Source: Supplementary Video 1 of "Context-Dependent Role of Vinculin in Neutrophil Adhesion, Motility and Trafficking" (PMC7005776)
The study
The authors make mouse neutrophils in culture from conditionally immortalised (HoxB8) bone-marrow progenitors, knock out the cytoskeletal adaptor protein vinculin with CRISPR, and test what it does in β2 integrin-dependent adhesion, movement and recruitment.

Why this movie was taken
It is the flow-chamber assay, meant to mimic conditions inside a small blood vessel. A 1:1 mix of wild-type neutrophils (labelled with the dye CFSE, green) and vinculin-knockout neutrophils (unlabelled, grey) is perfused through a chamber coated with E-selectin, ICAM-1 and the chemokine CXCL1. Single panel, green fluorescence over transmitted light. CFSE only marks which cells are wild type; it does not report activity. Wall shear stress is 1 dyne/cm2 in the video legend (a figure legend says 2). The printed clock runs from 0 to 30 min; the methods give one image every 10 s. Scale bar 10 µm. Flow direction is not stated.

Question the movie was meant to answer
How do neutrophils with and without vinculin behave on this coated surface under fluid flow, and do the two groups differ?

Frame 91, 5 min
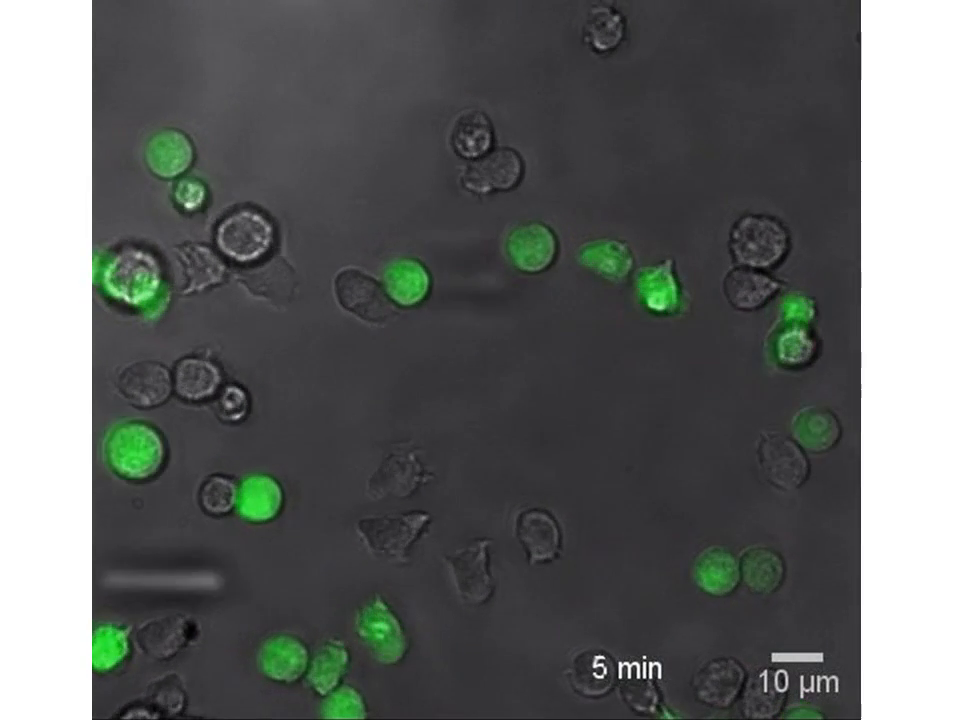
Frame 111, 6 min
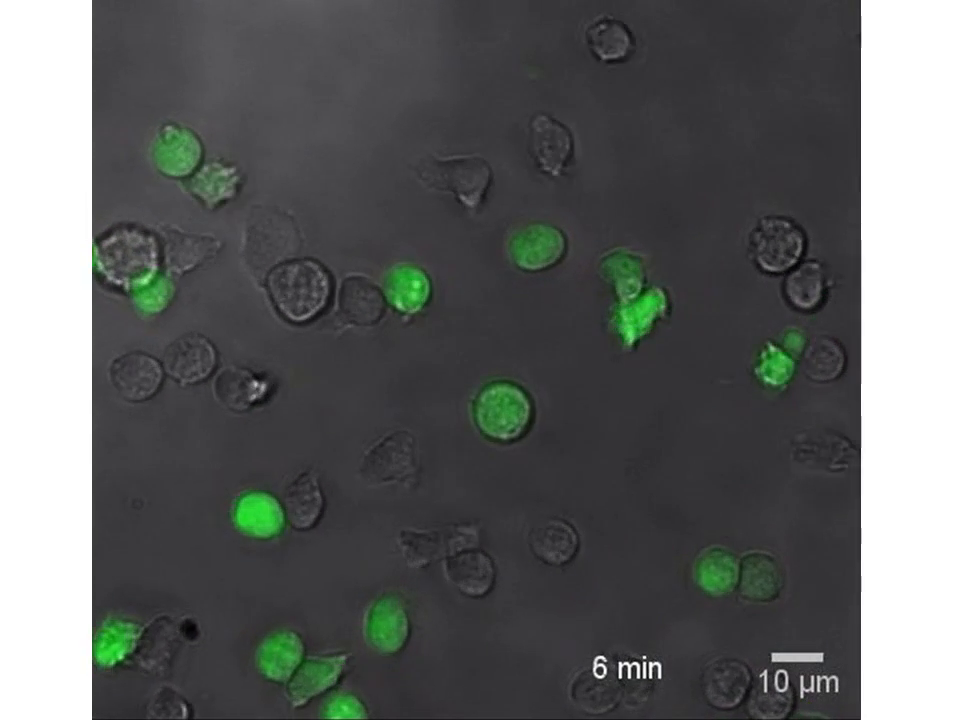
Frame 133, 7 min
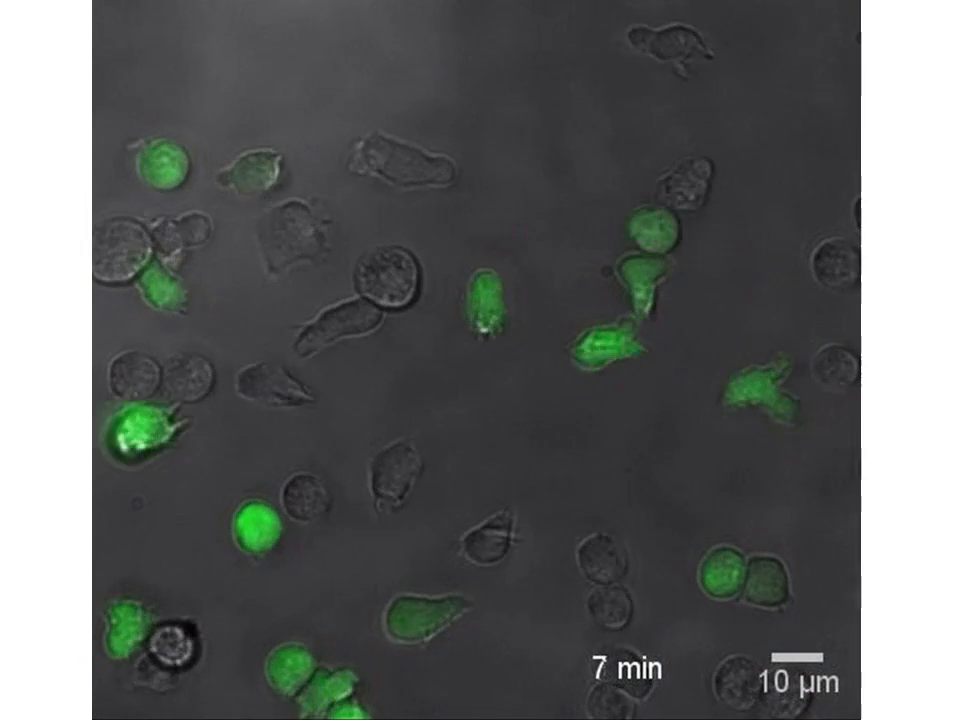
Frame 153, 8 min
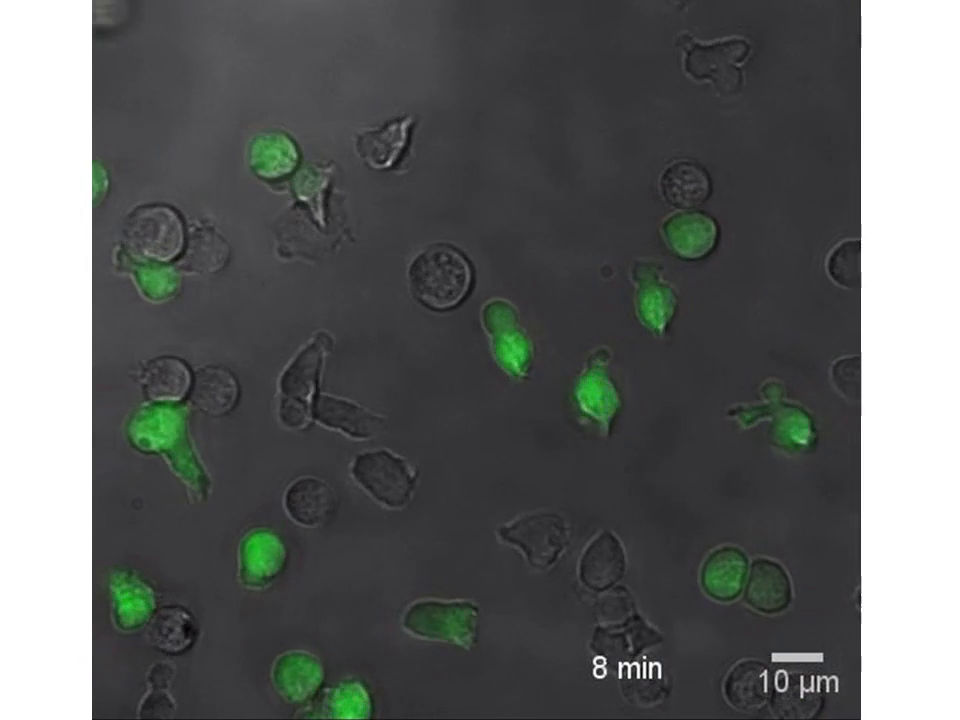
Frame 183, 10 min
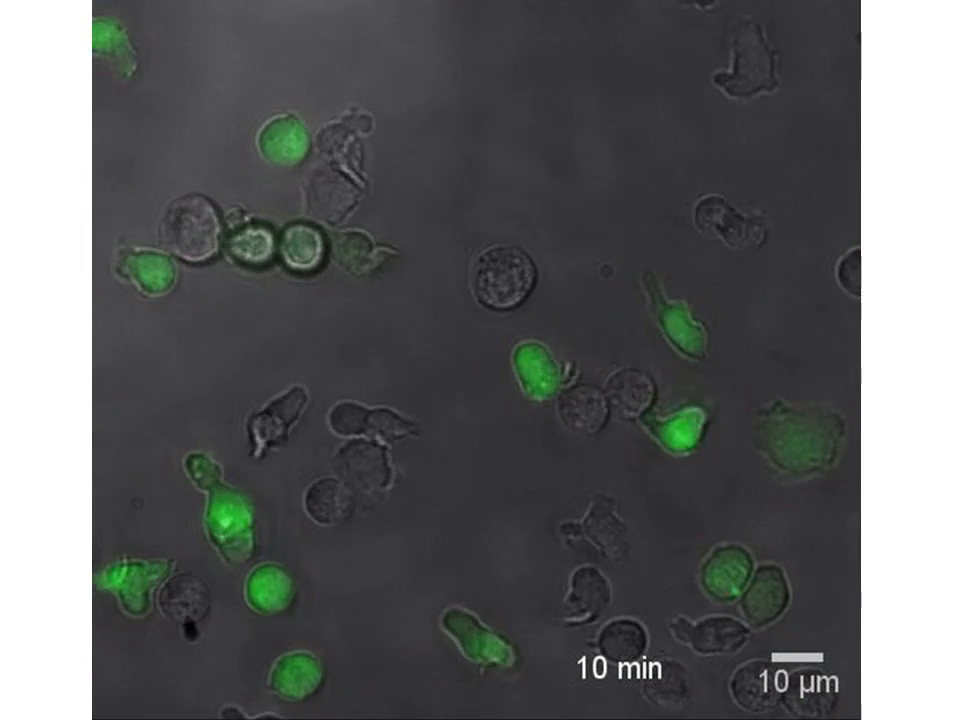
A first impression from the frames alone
Wild-type crawlers share one cross-flow direction at 7-10 min. Seen: between about 7 and 10 min several separate wild-type cells lengthen with similar tilt and shift toward the same side of the chamber, also somewhat downstream; the round one moves almost purely sideways. The dark particle and the held wild-type doublet stay fixed, so this is not stage drift. Nearby unlabelled cells at the same time stay put or move in differing or opposite senses. Flow drag acts along the stream and cannot by itself give a common sideways sense. Inference: a lateral gradient in CXCL1 or ICAM-1 coating, or integrin-dependent cross-flow guidance that needs vinculin. With so few cells, chance agreement is a real alternative.

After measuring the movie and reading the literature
Sideways drift not special to normal neutrophils
For about three minutes, 16 of 26 tracked neutrophils in a flow chamber crawled toward the same side and 4 went the other way, but cells with and without vinculin did this alike, and chance agreement in a single field cannot be ruled out.

The wild-type-only claim fails first. Between about 7 and 10.5 min the six wild-type neutrophils named in the finding do all move down the image, 5-19 um, while going downstream. But counting every cell I could track by hand, 8 of 14 wild-type cells go down and 3 up, against 8 of 12 vinculin-knockout cells down and 1 up. The genotype difference is 1.1 um (95% interval -4.9 to 7.1), so a moderate difference is not excluded, but none is seen. The other eight wild-type cells show no bias (2 down, 3 up), although removing chosen cells is unfair the other way. The largest downward move is by a knockout cell.

The movement itself is crawling: fronts extend before bodies follow. Stage drift is excluded by a fixed ring particle and the held doublet. Flow streaks lie near horizontal, but only three clean ones fall in the window and one is tilted, so a small flow disturbance is not fully excluded. One wild-type cell moved as others landed beside it.

Is there a shared direction in both genotypes? Pooled, 16 of 26 cells go down and 4 up. That counts against pure chance. Allowing for the choice of window, wild type alone gives p = 0.30, while pooled segments give 0.03 to 0.09 depending on the test and on how repeated fragments and neighbours are handled. It is borderline, from one field, with unblinded hand tracks and three uncertain knockout identities. It fades: 19 down and 5 up in the window, then 6 and 8, then 5 and 7. A fixed coating gradient should have lasted. Later, optical flow shows wild type and knockout drifting in opposite senses between 17 and 23 min, which segment tracks do not confirm.

The source paper reports movement with flow and no genotype difference. Its Fig. 3e tracks spread to both sides in both genotypes; Fig. 2 is the static assay, and the supplement legends add only the video. Cross-flow crawling by neutrophils is known: the review I opened cites Phillipson 2009 for it.

Seen: real sideways displacements, alike in both genotypes, for a few minutes. Untested: any cause. I give chance about 50%, a brief cue shared by both genotypes about 30%, drag or collisions 12%, and vinculin-dependent guidance 5%. The tests that would decide, namely more fields, reversed flow, dye swap and an imaged coating, cannot be run on this movie.

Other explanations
1) A transient lateral cue acting on both genotypes (soluble cue, flow change, patchy coating): about 0.30. For: the pooled result above. Against: it is borderline after correction; a fixed coating gradient should persist for 30 min and does not; coating and chemokine were not imaged.
2) Oblique drag, pushing or collisions between cells: about 0.12. For: W2 moved as out-of-focus grey cells landed beside it (frame 165); the loose streak detector gave 3.7 deg; one of three strict streaks is tilted. Against: strict median about 1 deg; a large round KO cell moved 22.4 um downstream with dy -1.0; W6 and W7 extend fronts downwards.
3) Vinculin-dependent cross-flow guidance: about 0.05. For: WT movers look more aligned (R 0.79 vs 0.41), but not significantly (permutation p 0.14); WT means slightly higher; in optical flow WT and KO differ in sign at 16.7-23.3 min, though segment tracks show no difference then (p 0.75, 0.78). KO spread along the stream is larger (Levene p 0.002), which is not a cross-flow effect. Against: 8 of 12 KO go down too.
4) Stage drift: excluded by the ring particle and doublet.
Remainder about 0.03: unlisted causes.

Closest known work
PMC7005776 (source, opened): same assay; downstream bias in both genotypes and two-sided spread; no lateral analysis over time.
PMC10651737 (review, opened): neutrophils on ICAM-1 move downstream, and it cites Phillipson 2009 for neutrophils migrating perpendicular to shear. Same: cross-flow crawling. Differs: no common side, no vinculin. Phillipson 2009 was searched for but not found.
PMC11552338 (passages opened): neutrophil direction in flow chambers set by thrombi rather than flow. Same: steering not due to flow; differs: a known attractant.
PMC10503216 (search abstract only): ICAM-2 and crawling against flow; another axis.
Left as new: only a borderline, unreplicated few minutes of shared side in one field.

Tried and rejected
Watershed segments with nearest-neighbour linking fragment (2006 tracks) and merge clusters; used only as a check, then re-tested with fragments joined. Optical-flow point tracking lost fast or deforming cells (K2, K5, K11, K12, W10), so hand tracks carry the window. A looser streak detector was replaced. Two WT cells that left or detached (near 580,228 and at the bottom edge at frame 134) and several unlabelled cells in clusters, at the lower right or detaching were not hand-tracked. Hand tracking was unblinded and done once. The first version put chance at 0.70 and had not tested the genotypes pooled; the pooled test spoke against that, so it was lowered.

